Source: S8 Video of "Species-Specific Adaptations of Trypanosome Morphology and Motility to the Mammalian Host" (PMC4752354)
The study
The authors use high-speed microscopy to compare the shape and swimming of livestock-infecting African trypanosomes (T. vivax, T. brucei, T. evansi, T. congolense) in blood, in fluids of different viscosity and among micropillars.

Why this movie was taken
It is one of a set used for single flagellar beat analysis. It follows one T. vivax cell, strain IL1392, in a fresh, undiluted wet film of mouse blood; the label calls it the "slim waveform", one of two waveforms the authors distinguish in this species. Transmitted light, one panel, no fluorescent marker; blood cells surround the parasite. The flagellum is attached along the cell body, with its tip at the anterior end. White lines were added by the authors: each marks the position of the cell's posterior end at the start of a flagellar beat. Recorded at 500 frames per second (2 ms per recorded frame); no clock is printed and the playback rate is not stated. Scale bar 10 µm. The black corners are outside the image.

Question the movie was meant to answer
How does this cell move from one flagellar beat to the next, and how do its speed and beating behave among the blood cells?

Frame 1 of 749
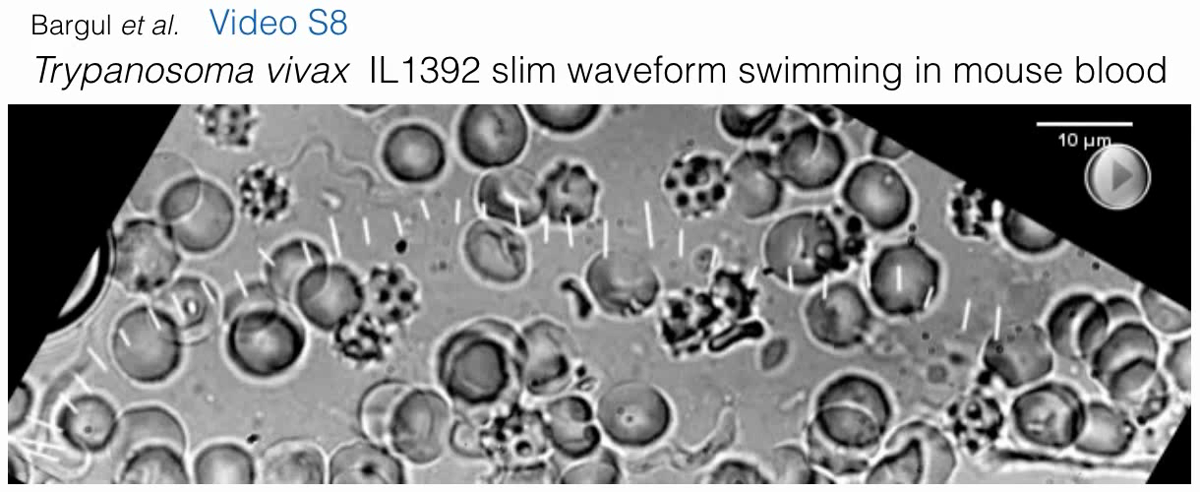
The system is a flagellate swimming through a crowd of host cells. In trypanosomes generally, dynein motors bend the axoneme of a single flagellum, with a paraflagellar rod running beside it. Bending waves usually start at the anterior tip and travel backward [PMC9536576], pulling the cell tip-first. Because the flagellum is attached along the body, each wave also deforms the flexible, microtubule-supported cell. At this scale viscosity overwhelms inertia, so the cell cannot coast and each advance has to come from ongoing beating. The movie tests how far one beat carries the cell, and whether red cells hinder it or give it something to push against.

Here the mouse red cells, several of them crenated into spiky echinocytes, stand apart with plasma channels between them, some only a few micrometres wide. The tracked parasite is probably the faint curved body at the far left, because it lies among the first of the authors' beat marks; the slender sinuous bodies in the upper left and at the lower edge would then be other trypanosomes. The beat marks already span the field, so this frame previews a route rather than showing progress. Most successive marks lie roughly 3–4 µm apart, implying modest net progress per beat; the first few are closer, about 2 µm. A still frame gives neither beat frequency nor speed.

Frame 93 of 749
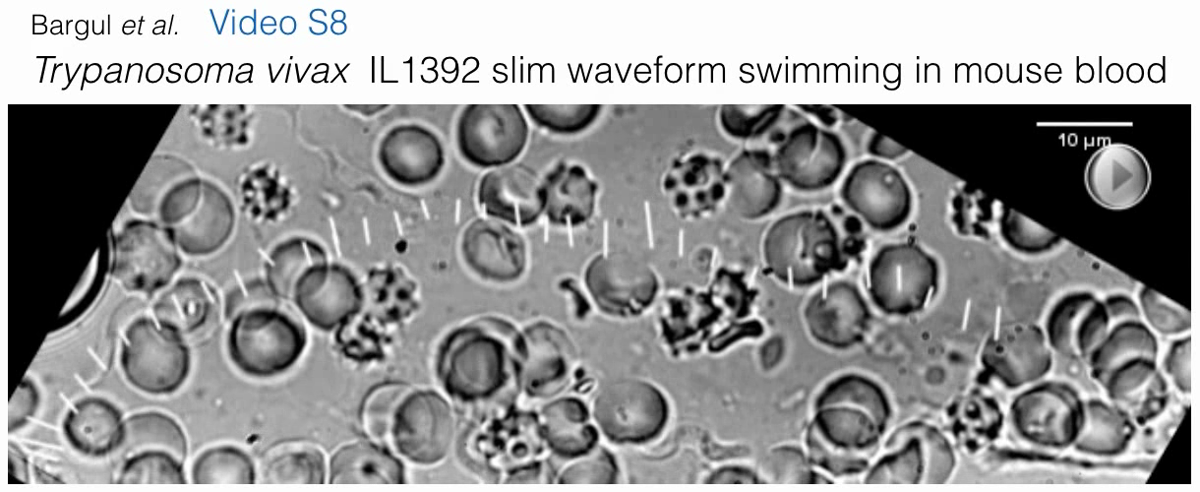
The parasite is beating hard but gaining little ground, because its front keeps running into the nearest red cell. Its body shows shallow S-shapes, two opposed bends at a time, instead of one long arch. This is probably the brief switch to shorter waves under mechanical resistance that the authors caption in a companion clip of this same cell (S17). Bends appear near the front first and reach the rear several frames later, so waves run from flagellar tip to base.

The beats can be counted by their effect on the host cell: the front dents the red cell's near side about every 20 frames, and each time the cell rounds up again, as the elastic spectrin skeleton under its membrane should make it do. The red cell is left about 1.5 µm from its starting place. The first marks that the posterior passes are only about 2–3 µm apart, so each beat buys less distance here although beating is fast. In earlier work T. brucei displaced red cells without deforming them [PMC3499580]; this T. vivax cell clearly dents one.

The upper-left and lower-edge trypanosomes change shape but largely keep their place.

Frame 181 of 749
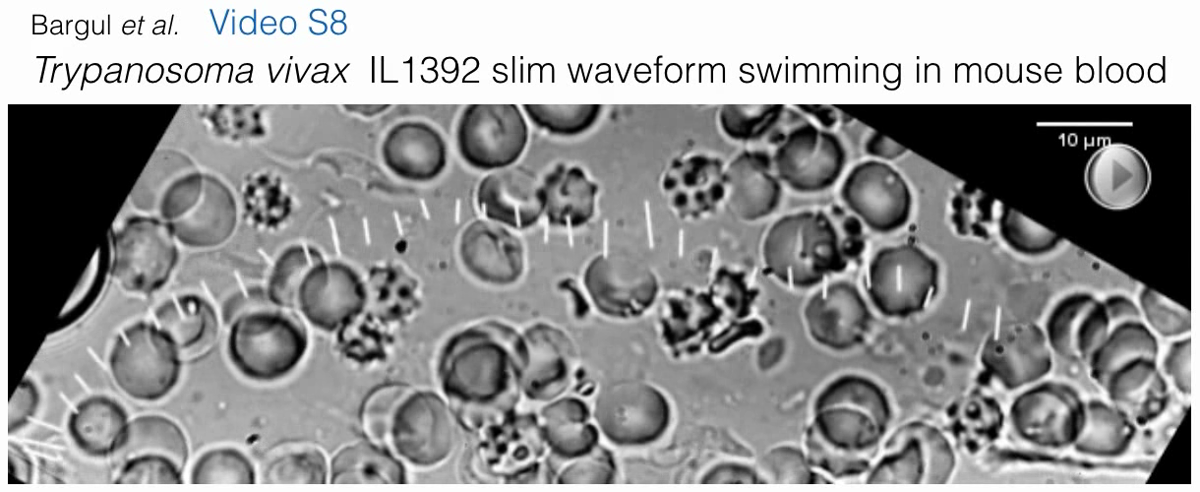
The parasite is now threading a gap between host cells and gaining more from each beat as it works deeper into the crowd. Its hind end flicks up about every 20 frames (near frames 106, 126 and 146), so the beats can be counted. The authors' marks at these flicks lie about 3.7 µm apart, against roughly 2.5 µm per beat before. The rhythm has hardly changed, so the cell speeds up by advancing farther per beat, which fits its return to a longer wave once the first red cell is passed. The front, meanwhile, sweeps beside the neighbouring upper red cell and then against the overlapping pair.

The host cells yield in sequence. The red cell with the bright central spot stretches early, then its spot moves toward its rim and stays there, so it was probably tilted rather than just dented; it ends about 1.5–2 µm from its starting place. Late on, one member of the pair narrows as the parasite presses past.

The upper-left trypanosome also undulates, yet hardly advances, so beating alone does not guarantee travel; it may be tethered.

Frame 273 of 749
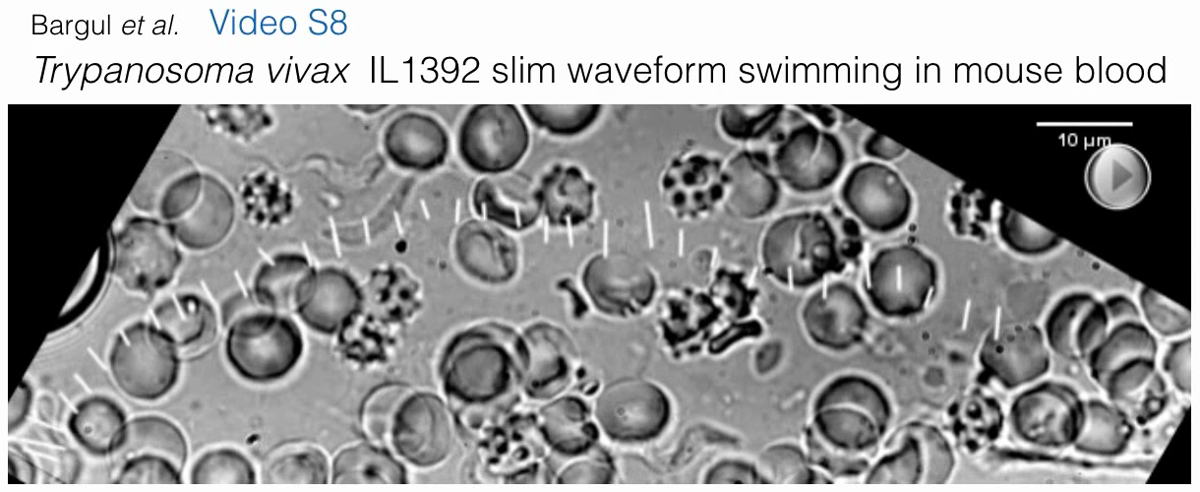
The parasite has cleared the overlapping red-cell pair and entered the plasma channel beyond, its posterior end roughly 15 µm farther along the route after about four beats. In this open stretch the slim waveform is plain: the whole body forms one arch, then the opposite bend as its leading part reaches the next red cell. Wave direction can be read here. Each bend passes the forward part of the body first and sweeps some 8 µm back toward the posterior within about 14 frames, so waves travel from flagellar tip to base, the direction that pulls a trypanosome tip-first.

The contacted member of the pair broadens, then keeps a flattened, creased edge after the parasite leaves, so it was probably folded or tilted against its neighbour. The red cell ahead tilts and moves only about half a micrometre, while the oval cell beside it slides nearly 1 µm back toward the parasite. Neither is pushed forward.

The authors' marks remain about 3.5–4.4 µm apart both beside the pair and in the channel, so contact causes no obvious loss of advance per beat here. The neighbouring trypanosome still undulates nearly in place.

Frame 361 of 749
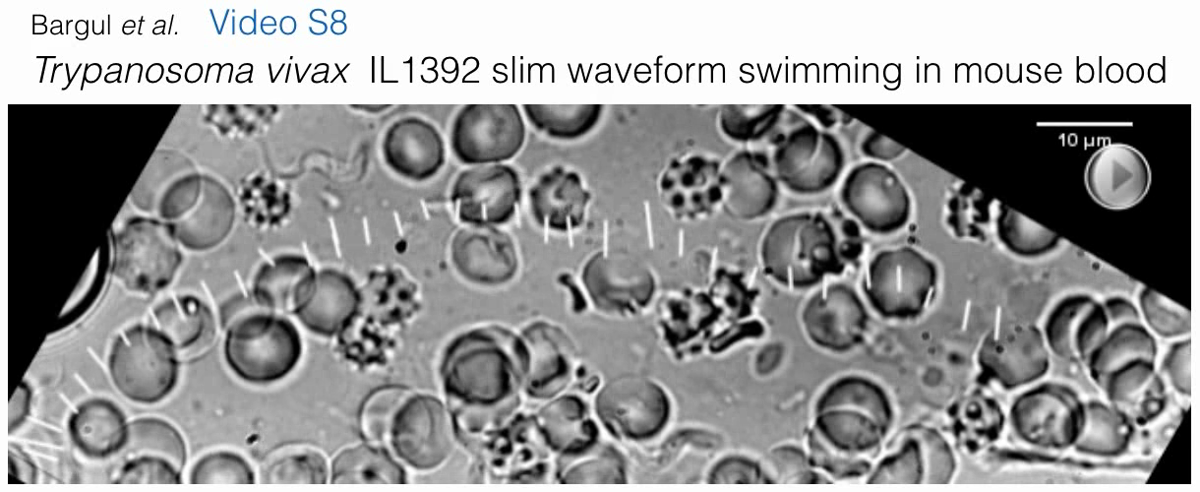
The parasite is driving from the open channel into a tight passage at the next red cell. Its body reverses its bend repeatedly, as the attached flagellum should make it do, until only a straight posterior stub remains outside. The anterior part has probably slid over or under this cell, where faint lines cross its outline.

The posterior end advances about 10 µm, passing three to four of the authors' marks, so progress per beat stays near 3 µm as the parasite enters the obstacle. The clock on a companion clip of this same swim (S7) implies about 1.65 ms per movie frame, which makes the pace about 70 µm/s. The red cell rocks about every 24 frames, the same rhythm as the bends in the open channel, so there is no sign that the passage slows the beat.

The red cell, folded at first, unfolds into a rounder outline and shifts 2–3 µm backward, leaving the spiky echinocyte it touched. Backward displacement is what a swimmer gaining thrust from the cell would cause, although elastic recoil or flow could contribute.

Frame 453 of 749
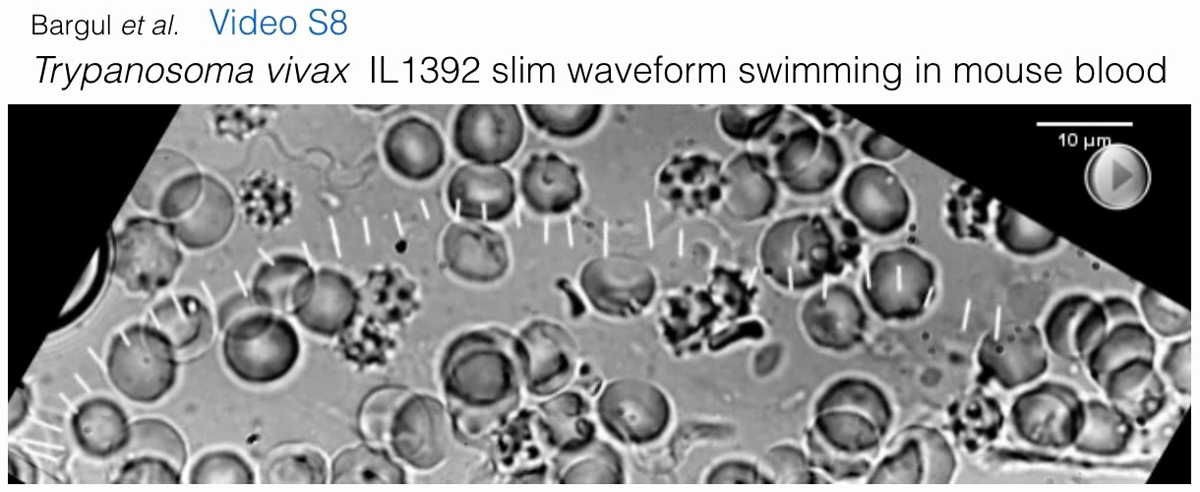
The parasite has come out of the red-cell passage and driven past the echinocyte beyond it into the next plasma channel, still beating. The emerging body arches, takes an S-shape, then arches again; its front now lies beside the next spiky echinocyte.

Its posterior end moves roughly 15 µm, passing about five marks, so advance per beat stays near 3 µm at about 100 µm/s. That is faster than on the way into the passage, but the beat has not sped up by much: the echinocyte rocks about every 24 frames, as the previous red cell did. Part of the difference may come from reading the posterior as a faint stub at the passage mouth.

The passed echinocyte rocks, then settles about 1 µm backward and 1.5–2 µm to one side, again consistent with pushing off, though drift is possible. The oval cell beside the passage also ends about 1 µm farther back. The red cell below the channel flattens and broadens late, probably tilted by a body sweep.

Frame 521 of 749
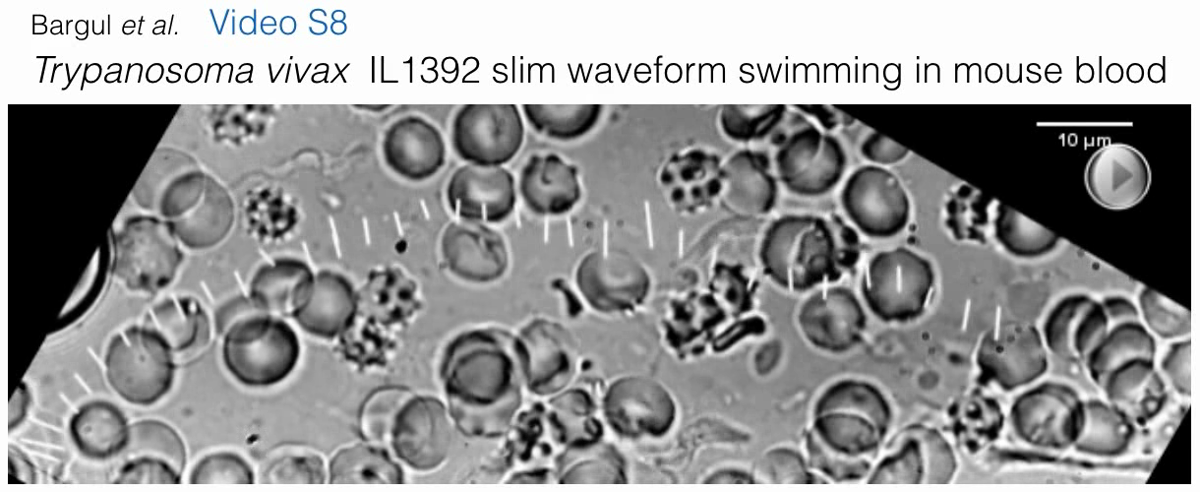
The parasite is repeating one full beat cycle at nearly constant pace, which lets single beats be read. Its body arches toward the upper echinocyte, sweeps into the opposite slope, then arches again, and at the start of each arch the thin posterior end lies one author's mark farther on. The attached flagellum therefore completes a beat about every 21 frames, near 29 per second at about 1.65 ms per frame. Three successive beats gain about 3.7, 4.7 and 3.7 µm, or roughly 110 µm/s, the largest steps so far, and they come in open plasma between host cells. Each bend again passes the front before the rear, so the waves still run tip to base.

The front reaches the red cell beside the dark echinocyte, where lines crossing that cell suggest it slides over or under. A small round body, perhaps a platelet, is pushed about 2 µm sideways early on. The red cell just passed becomes slightly rounder again, fitting elastic recovery.

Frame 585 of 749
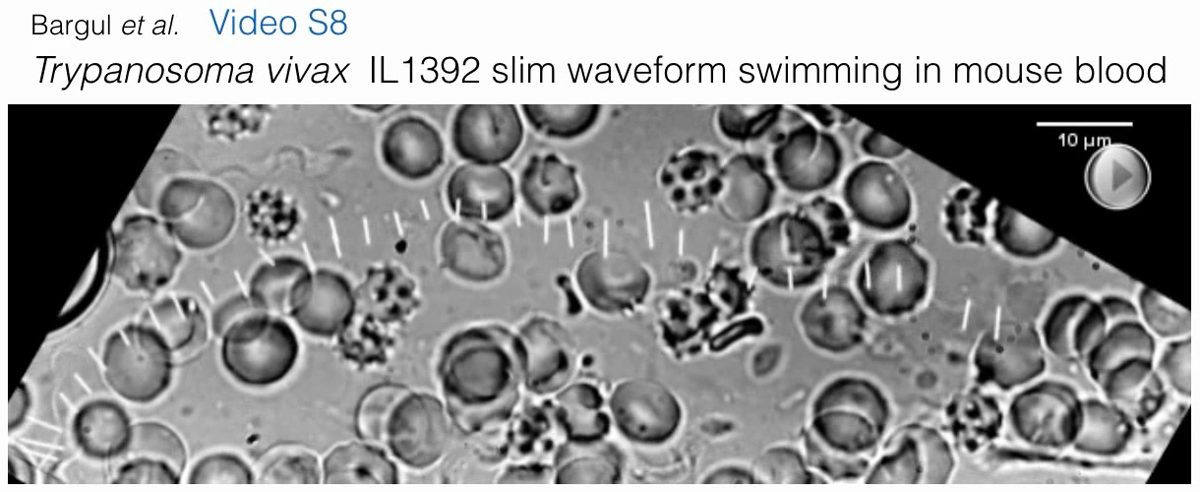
The parasite is working through a tight junction of host cells, and its beating now shows mainly in how those cells move. Its rear slopes toward the red cell attached to the dark echinocyte, shortens to a faint stub, then is lost against the pair. Ahead, the thin anterior flagellum has already crossed the next crenated cell: faint lines sweep across that cell and an arc appears in the plasma beyond it. The pale stretch in the gap between the two cells at the end is therefore mid-body, so one parasite now spans both obstacles.

While it is hidden, the red cell and echinocyte rock to and fro together, as alternating sweeps of the attached flagellum should make them do, and the contents of their overlap are redrawn. The red cell ends about 1 µm backward while the echinocytes below stay put, and the crenated cell ahead is also drawn about half a micrometre back, so local reaction to thrust is likelier than bulk flow, though recoil remains possible.

The authors' marks lie about 4 µm apart here, so contact does not shorten the advance per beat. Beat rate cannot be read directly while the posterior is hidden. The upper-left trypanosome, which had lain against a red cell, starts to draw away from it by 1–2 µm.

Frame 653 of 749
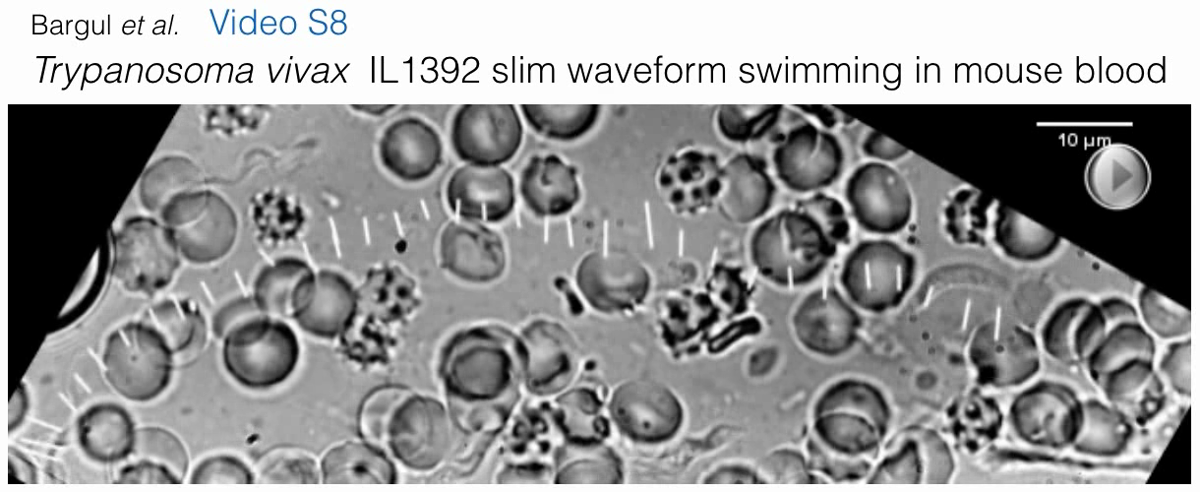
The parasite is pulling free of the crenated cell ahead of the pair, still beating steadily. Its body arches, bends the opposite way, then arches again about every 24 frames, near 25 beats per second at about 1.65 ms per frame, so the passage has slowed the beat at most slightly. The rear of the thick body has reached the authors' mark just beyond the cell, while a thin posterior end may still lie under its rim. Marks under and beyond this cell stay about 3–4 µm apart, so the passage again costs little advance per beat.

Lines crossing the cell suggest that the body slid over or under it. The cell is swept about 1.5 µm sideways early, swings back, and ends about 1.5 µm backward while most neighbours hold position. That strengthens the case for local reaction to thrust, though recoil remains possible.

Each arch shows first in the thin anterior flagellum and then in the thicker body behind it, as tip-to-base waves require. The upper-left trypanosome keeps moving away from the red cell it had lain against, by several micrometres, its thin end leading toward an overlapping red-cell pair.

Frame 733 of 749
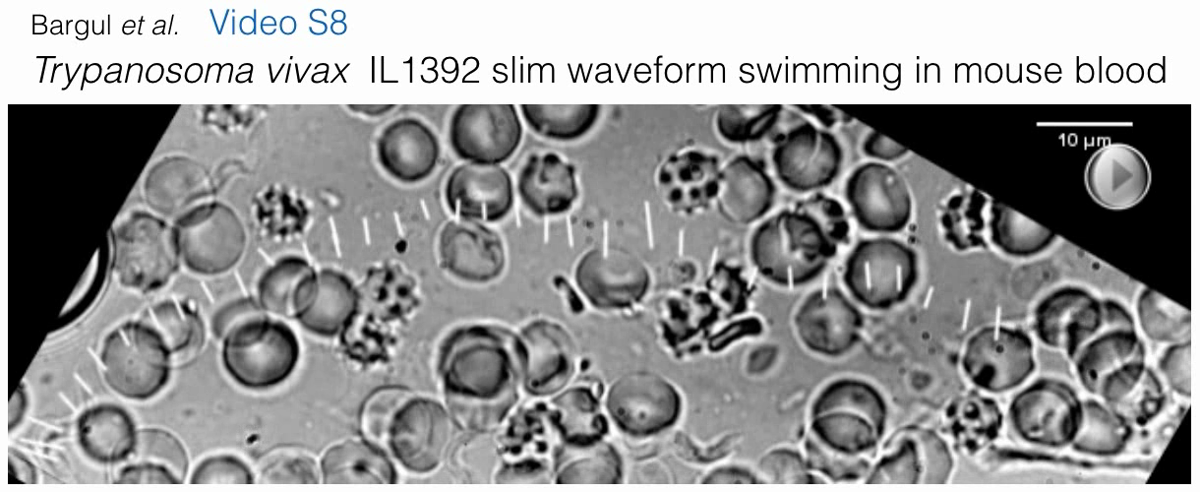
The parasite is ending its tracked run by driving into the stacked red cells beyond the last plasma gap. Its body alternates three times between an arch and the opposite slope, about every 25 frames, or near 24 beats per second at about 1.65 ms per frame. That is a little slower than the 29 per second read in the wider channel; contact with the stack could load the flagellum, but three beats are too few to be sure. Its thin posterior end passes the authors' last three marks, gaining about 3.5–4 µm per beat at close to 100 µm/s, and then the body is lost against the stack.

A pale round body, perhaps a platelet or ghost cell, rocks away with each arch and back with each slope, so the sweeps displace it directly or through the plasma. The stack rearranges and its upper cell shifts about 1 µm, probably levered by the entering front. The spotted red cell beneath the route rounds up once the body has passed, which fits elastic recovery.

The upper-left trypanosome travels several micrometres more, thin end first, and slides in among the overlapping red cells there.

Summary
A single flagellum, attached along the cell body, bends this *T. vivax* from side to side. Viscosity prevents coasting, so its travel depends on continued beating. Times assume about 1.65 ms per movie frame, from the clock on the authors' companion clip of the same swim (S7). The parasite starts by butting the first red cell with shallow S-shaped bends (to about frame 93, 0.15 s). It threads an overlapping red-cell pair around frame 181 (0.3 s) and leaves it by 273 (0.45 s) with the whole body in one long wave. It then slips through a tight passage (361, 0.6 s), passes an echinocyte into open plasma (453, 0.75 s), and is hidden by another junction (585, 0.97 s). It pulls free of a crenated cell by 653 (1.1 s) and ends in stacked red cells (about 730, 1.2 s). The marked route is about 115 µm. Bends pass the front before the rear wherever the body is clear, so the waves run tip to base. Red cells dent, tilt and shift as it passes, and several become rounder again afterwards, as an elastic membrane skeleton allows.

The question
Beats come about every 22 frames, near 28 per second, and carry the cell about 3.5 µm each, or about 95 µm/s along the marked route, without a visible stop. Rhythm stays fairly even: about 21 frames per beat at the start (frame 93) and in the wide channel (521), and 24–25 near the end (653, 733), which may be slight slowing. Distance per beat varies more: about 2–3 µm over the first five beats against a red cell, then mostly 3–4.5 µm, similar in open plasma and against host cells. So the crowd costs this cell little once it is under way, and its early gain in speed comes from longer steps rather than faster beating. The movie answers the question well for distance per beat and average rate; single beats stay uncertain while red cells hide the posterior, and the absolute times rest on the companion clip.

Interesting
1. Several red cells along the route finish about 1–3 µm from their starting places, mostly behind them, while most cells away from it move less than 1 µm. The parasite may gain thrust by pushing them backward; *T. brucei* swims fastest among obstacles of red-cell size and spacing [PMC3499580]. I am fairly sure of the pattern, less of the cause; recoil or flow could contribute. Tracking all cells, with beads reporting flow and an optically trapped red cell measuring force, would test this.

2. The upper-left trypanosome undulates with little progress while lying against a red cell, then from about frame 500 draws away and travels roughly 10 µm, thin end first, in among other red cells. It could have been tethered by its rear, or have reversed its wave. The movement is sure, the cause unknown. High-speed tracing of its flagellum and gentle flow would separate these.

3. The first beats gain least, and there the body shows shallow S-shapes while its front repeatedly dents a red cell. The authors caption a brief waveform change under mechanical resistance in a clip of this same stretch (S17). Shorter waves probably explain the shorter steps, but simple obstruction would also shorten them. Tracing the wave in the same cell against stiff and soft obstacles would show which.

